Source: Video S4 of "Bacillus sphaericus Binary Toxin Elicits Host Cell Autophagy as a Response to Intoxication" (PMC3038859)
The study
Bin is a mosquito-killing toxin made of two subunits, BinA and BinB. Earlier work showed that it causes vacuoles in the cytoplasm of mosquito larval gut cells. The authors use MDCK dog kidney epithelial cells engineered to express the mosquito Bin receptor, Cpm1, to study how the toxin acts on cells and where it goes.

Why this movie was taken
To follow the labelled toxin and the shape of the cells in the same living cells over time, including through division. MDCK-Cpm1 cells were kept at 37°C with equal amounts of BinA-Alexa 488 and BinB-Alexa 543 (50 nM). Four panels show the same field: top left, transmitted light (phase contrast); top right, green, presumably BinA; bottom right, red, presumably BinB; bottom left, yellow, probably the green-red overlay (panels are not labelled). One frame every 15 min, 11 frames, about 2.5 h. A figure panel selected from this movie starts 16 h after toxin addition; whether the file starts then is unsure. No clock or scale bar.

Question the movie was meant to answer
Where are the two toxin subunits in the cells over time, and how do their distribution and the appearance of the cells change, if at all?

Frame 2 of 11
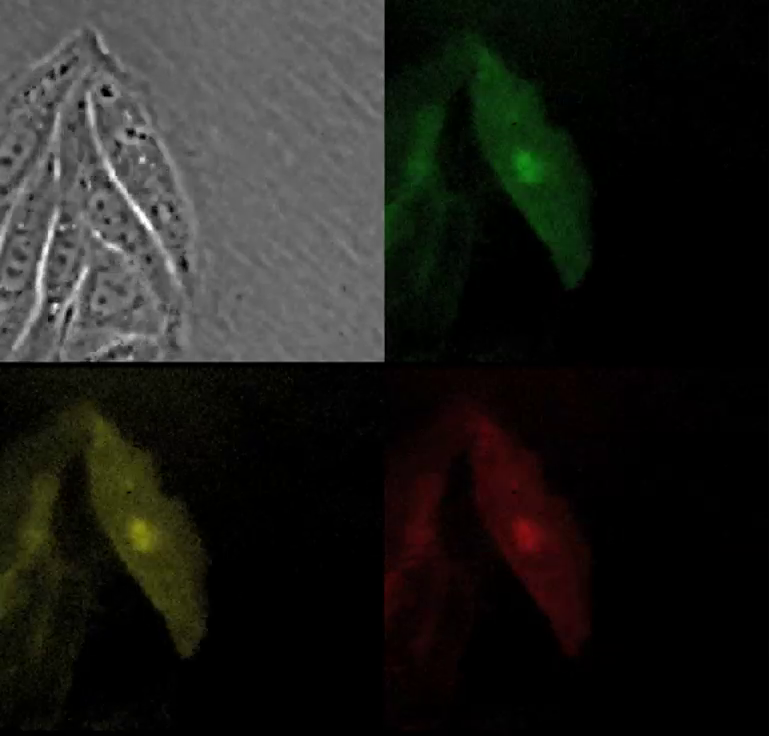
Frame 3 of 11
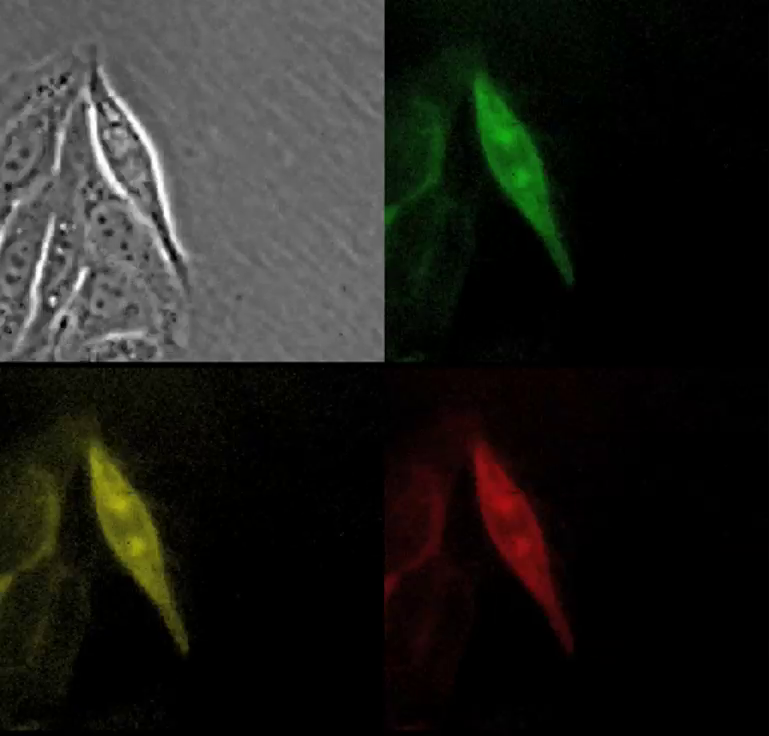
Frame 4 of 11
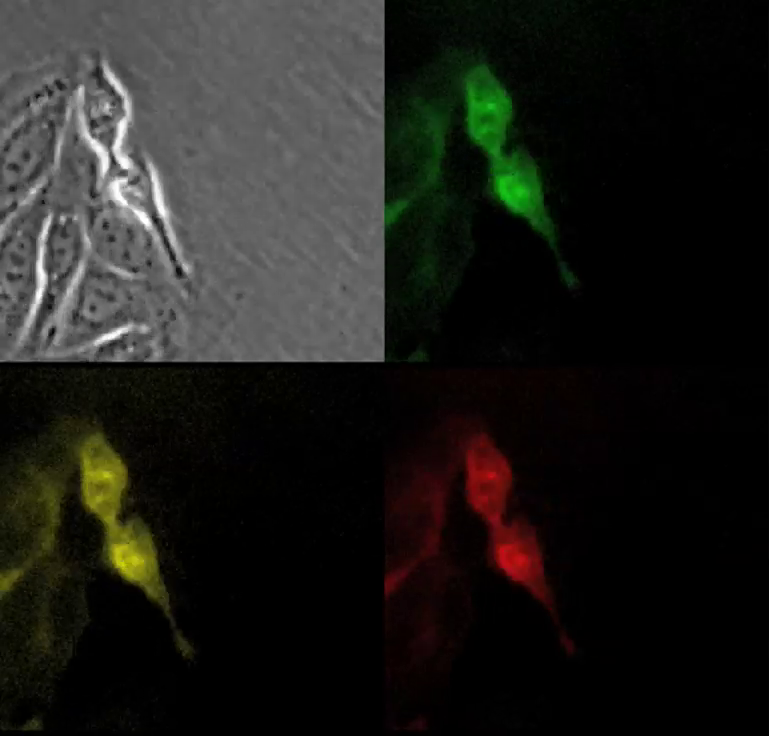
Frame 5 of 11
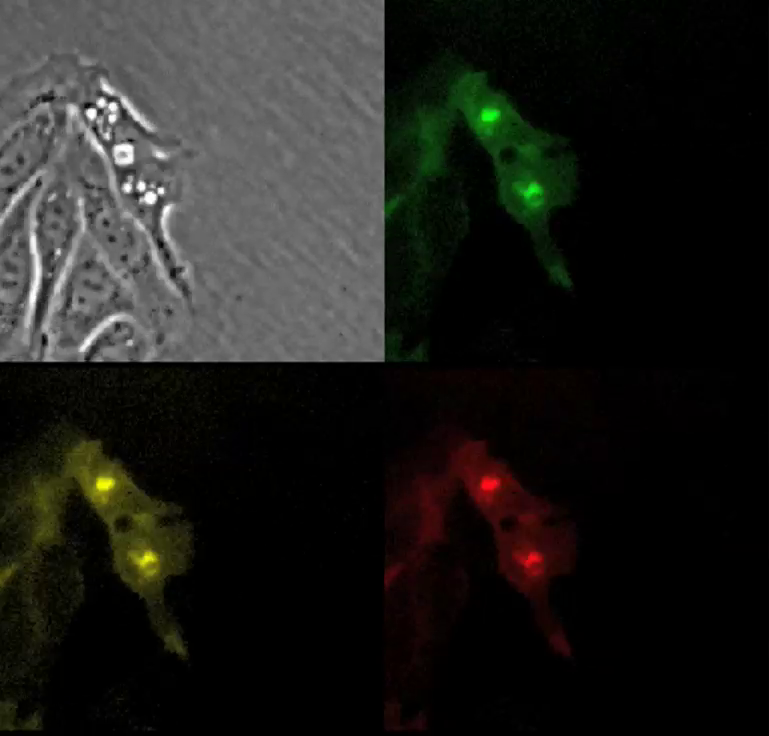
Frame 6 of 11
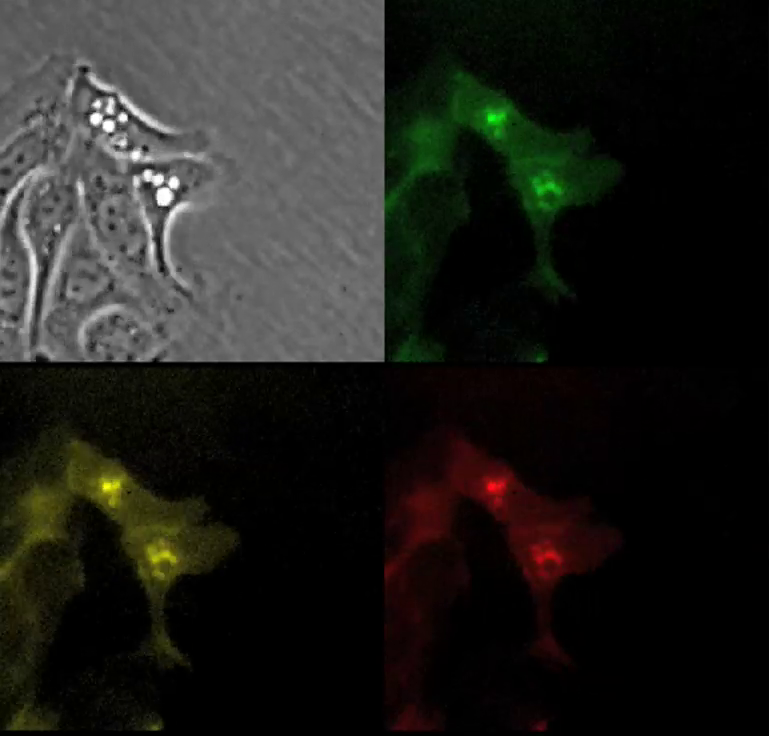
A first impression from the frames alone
Vacuole clusters become visible in both sisters within one interval, just after furrowing. Frames: at frame 4 the two joined daughters look only granular. At frame 5, about 15 min later, each has several phase-bright round vacuoles clustered at its own toxin store. An undivided deeper cell with similar diffuse label, and the weakly labelled neighbours, have no such clusters. Inference: near-synchronous onset in two cells with unequal stores suggests a shared cell-cycle trigger at mitotic exit, such as restarted fusion or ion and water transport in endosomes already primed by toxin, rather than each cell reaching a dose threshold independently. Alternatives: small vacuoles were already present and hidden by the thick dividing body, or the daughters behave alike because they share one history. This is one division, without a toxin-free control.

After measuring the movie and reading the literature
Toxin-filled cells vacuolate around division: already reported
Two sister cells loaded with a mosquito toxin show bright vacuoles within about 15 minutes of pinching apart, an effect the paper already names post-mitotic vacuolation; in other movies vacuoles were sometimes visible before the split, and some dividing cells showed none.

What could not be tested comes first: no movie shows dividing cells without toxin, frames are about 15 minutes apart, and there is no 3D view. A trigger at mitotic exit therefore cannot be established, and 2 of 6 vacuolating divisions speak against it as the start.

The observation itself is right. The edge cell contracts and furrows by frame 4; by frame 5 both daughters hold round bright vacuoles beside their toxin stores. Compact bright bodies go from none to eleven in one interval, one of them doubtful, and persist. Summed toxin label stays nearly level, so no burst of uptake accompanies this.

It is also the paper's own result. The authors name post-mitotic vacuolation, plot it in Fig. 3A, show it in Figs 3B and 4D, and print this very cell in Fig. 7C. They propose that reduced autophagy in dividing cells permits it.

I scored nine divisions by eye in four movies from three recordings (S2 is a crop of S1). Vacuoles followed in both daughters in 6 of 9. Three of 9, two in S1 and one in S3, gave no visible vacuoles. S2-S4 were chosen to show the effect, so this is not a rate. Of the six, two had clear vacuoles before cleavage, one was ambiguous, and three, including this movie's cell, showed none before furrowing. 'Just after furrowing' thus fits half of the cases, not all.

The suddenness may be partly optical. In S3 frame 15 a flattened daughter shows vacuoles while its rounded sister shows almost none; a frame later the sister shows many. The body in frame 4 here is equally thick. My attempt to look past the halo using label-free holes failed its positive control.

Sisters agreed in 9 of 9, but sisters share a mother, so this does not single out a trigger. I tested whether mothers destined to vacuolate already hold more bright dots: they did not separate from the others, so I lowered that idea.

Best account: toxin-loaded compartments in some cells swell around division and become conspicuous as daughters re-flatten. This is seen in the cells counted. The cause, whether autophagy, restarted recycling, volume recovery or toxin load, is untested. The nearest paper is the source itself; only unsystematic details of timing are left over, and interest is low.

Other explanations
(1) Mitotic exit starts vacuolation: about 20%. For: 3 of 6 vacuolating divisions show nothing before furrowing, and vacuoles grow afterwards. Against: 2 of 6 show vacuoles before cleavage. (2) Earlier vacuoles hidden by the thick body contribute to the suddenness in S4: about 40%. For: in S3 frame 15 a flattened daughter shows vacuoles while its rounded sister shows almost none, then many in frame 16. Against: vacuoles are visible in some round cells in S2; the label-hole test could not decide. (3) Each daughter independently crosses a dose threshold: about 10%. Against: sisters agree 9 of 9. Toxin load was measurable only in S4, so load of the parent could still gate vacuolation. (4) Normal at division without toxin: about 10%. Against: 3 of 9 divisions in toxin show none. Not excluded without a toxin-free movie. (5) Volume and membrane-recycling recovery late in division (PMC2198941) swells compartments: about 15%, untested here.

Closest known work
PMC3038859 (source, opened): same cell and same effect, named and plotted; it does not analyse sister timing or onset before cleavage. Left as new: only those hand-scored details, too few to stand alone. PMC2198941 (opened at passages): BSC1 cells lose about 30% of volume by metaphase and recover it late in cytokinesis; same window, no toxin or vacuoles. PMC8073846 (opened at passages): Bin in human cells; no mitosis match. PMC9387486 (opened at passages): Bin review; vacuolation and autophagy, no mitosis match. PMC3146493 and PMC10803372 (not opened, search abstract only): toxin or kinase-inhibitor vacuoles, no division link in the abstract.

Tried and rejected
Went against my reading or failed: (a) bright dots in mothers over three frames before rounding, as a predictor. Vacuolating: S3 25/30/31 and 19/16/16, S2 8/11/5 and 11/12/10, S1 15/13/13. Non-vacuolating: S3 27/17/11, S1 16/18/19. No separation within a movie; box choice, a ring-shaped particle and halos contaminate it, so it is uninformative at best. (b) Label-free holes as a halo-independent test: failed its own positive control in frames 5-7. (c) 3 of 6 vacuolating divisions show nothing before furrowing, which fits the first reader. (d) Wrong panel offset (440, not 384 px) in a first run, discarded. Rejected as causes: repeated frames, exposure steps, a burst of toxin uptake. Not scored: a rounded S3 cell lower left, movie ends; an S1 cell dividing at about frames 77-80 with dots afterwards, order unclear. Literature searches gave no match in titles and openings returned.

